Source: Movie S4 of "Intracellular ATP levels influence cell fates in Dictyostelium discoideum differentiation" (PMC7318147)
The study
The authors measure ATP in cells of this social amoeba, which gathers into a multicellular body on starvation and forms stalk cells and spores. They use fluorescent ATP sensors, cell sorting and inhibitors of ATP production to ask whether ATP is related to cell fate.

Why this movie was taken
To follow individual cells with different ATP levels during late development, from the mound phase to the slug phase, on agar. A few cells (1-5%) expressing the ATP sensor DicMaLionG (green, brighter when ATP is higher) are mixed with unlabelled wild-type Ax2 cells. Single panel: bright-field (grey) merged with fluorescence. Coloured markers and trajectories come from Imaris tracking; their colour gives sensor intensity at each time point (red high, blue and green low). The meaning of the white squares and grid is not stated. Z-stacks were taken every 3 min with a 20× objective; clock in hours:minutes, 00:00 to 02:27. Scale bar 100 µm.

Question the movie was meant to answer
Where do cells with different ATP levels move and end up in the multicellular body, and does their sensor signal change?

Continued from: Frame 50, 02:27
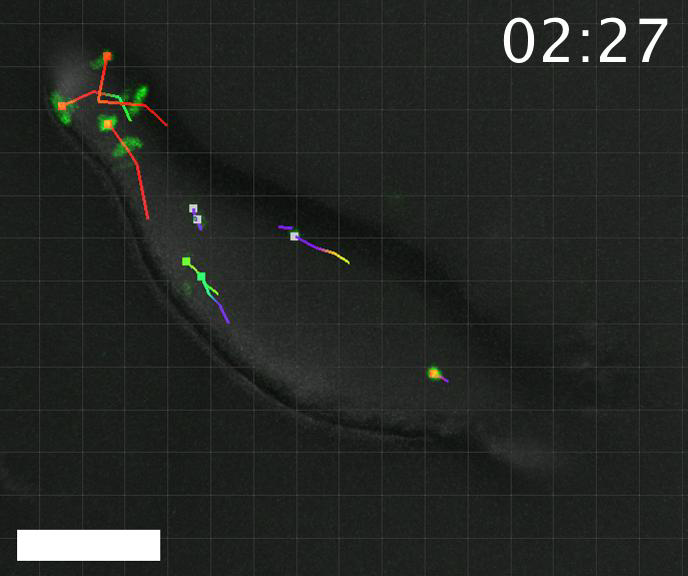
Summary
The amoebae in this aggregate crawl together, then break symmetry into a slug. In other mounds, rotating cAMP waves [PMC6345914] and contact between neighbours [PMC9623536] accompany such turning; neither is imaged here. From 00:06 the cells circulate clockwise, at up to about 20 µm/min, with strong and weak DicMaLionG cells sharing the flow. After field drift is subtracted, the mound is displaced by about 100 µm by 00:42, then creeps back about 17 µm by 00:54.

By 01:12 a tip emerges on the former trailing flank while rotation continues. By 01:33 it is a rounded finger holding several strongly labelled cells. From 01:51 the body streams forward behind it, and by 02:27 it is a tapered slug with a tail, its tip advancing at about 7.5 µm/min. Known sorting suggests the front is prestalk, but fate is unlabelled.

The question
Partly answered. High-signal cells become enriched in the tip and most weak tracked cells stay behind it, seen at 01:33 and more clearly at 02:27. At 00:00-00:42 both kinds are scattered and circulating, so early signal does not visibly predict a route. One strong cell can be followed along the rim into the tip (00:51-01:24), dimming and rebrightening on the way, but another heading there dimmed and ended mid-body by 01:51. A strong cell also lies near the rear at 02:27. In a later study with a red relative of this sensor, bright cells gathered at the mound tip but strong expressers of a plain fluorescent protein did not [PMC9623536], which argues against expression alone.

Sensor signal does change both ways, but not all of this is ATP. Several cells fade in one sector of the rotating mound, and one loses about 85% of its visible signal there while its marker still reads high (00:18-00:27), so depth or scattering is likely. The sensor itself can report falls this fast: in the authors' oligomycin control it nearly vanishes within about 8 minutes. Overlap, track swaps and white markers add uncertainty. Few cells are tracked, and final fate is unseen.

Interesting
1. The mound slides about 100 µm, then its tip grows out roughly the opposite way (00:42, 01:33). Wild-type mounds of another strain are described as non-motile [PMC3783435], so the slide is unexpected, and its direction may not set the slug axis. I am moderately sure of the reversal, but this is one mound. Test: image many drift-corrected mounds with a cAMP reporter.

2. A strongly labelled cell circulates in the rear and is probably the one near the tail at 02:27, since its pace of about 5 µm/min bridges the gap. It might be an anterior-like or rearguard cell; anterior-like cells lie among prespore cells in other slugs [PMC2845816]. I am fairly sure it is bright, but less sure of its identity. Test: combine a prestalk reporter with an ATP-insensitive reference fluorophore.

3. Tip cells cross the axis in opposite directions (02:12-02:27) while body cells advance more directly. In other slugs prestalk cells rotate and prespore cells move straight [PMC6345914], so this could be rotation around the tip, continuing the mound's circulation. I am moderately sure, since identity swaps could mimic it. Test: track in three dimensions at intervals of seconds, with cAMP signalling perturbed.

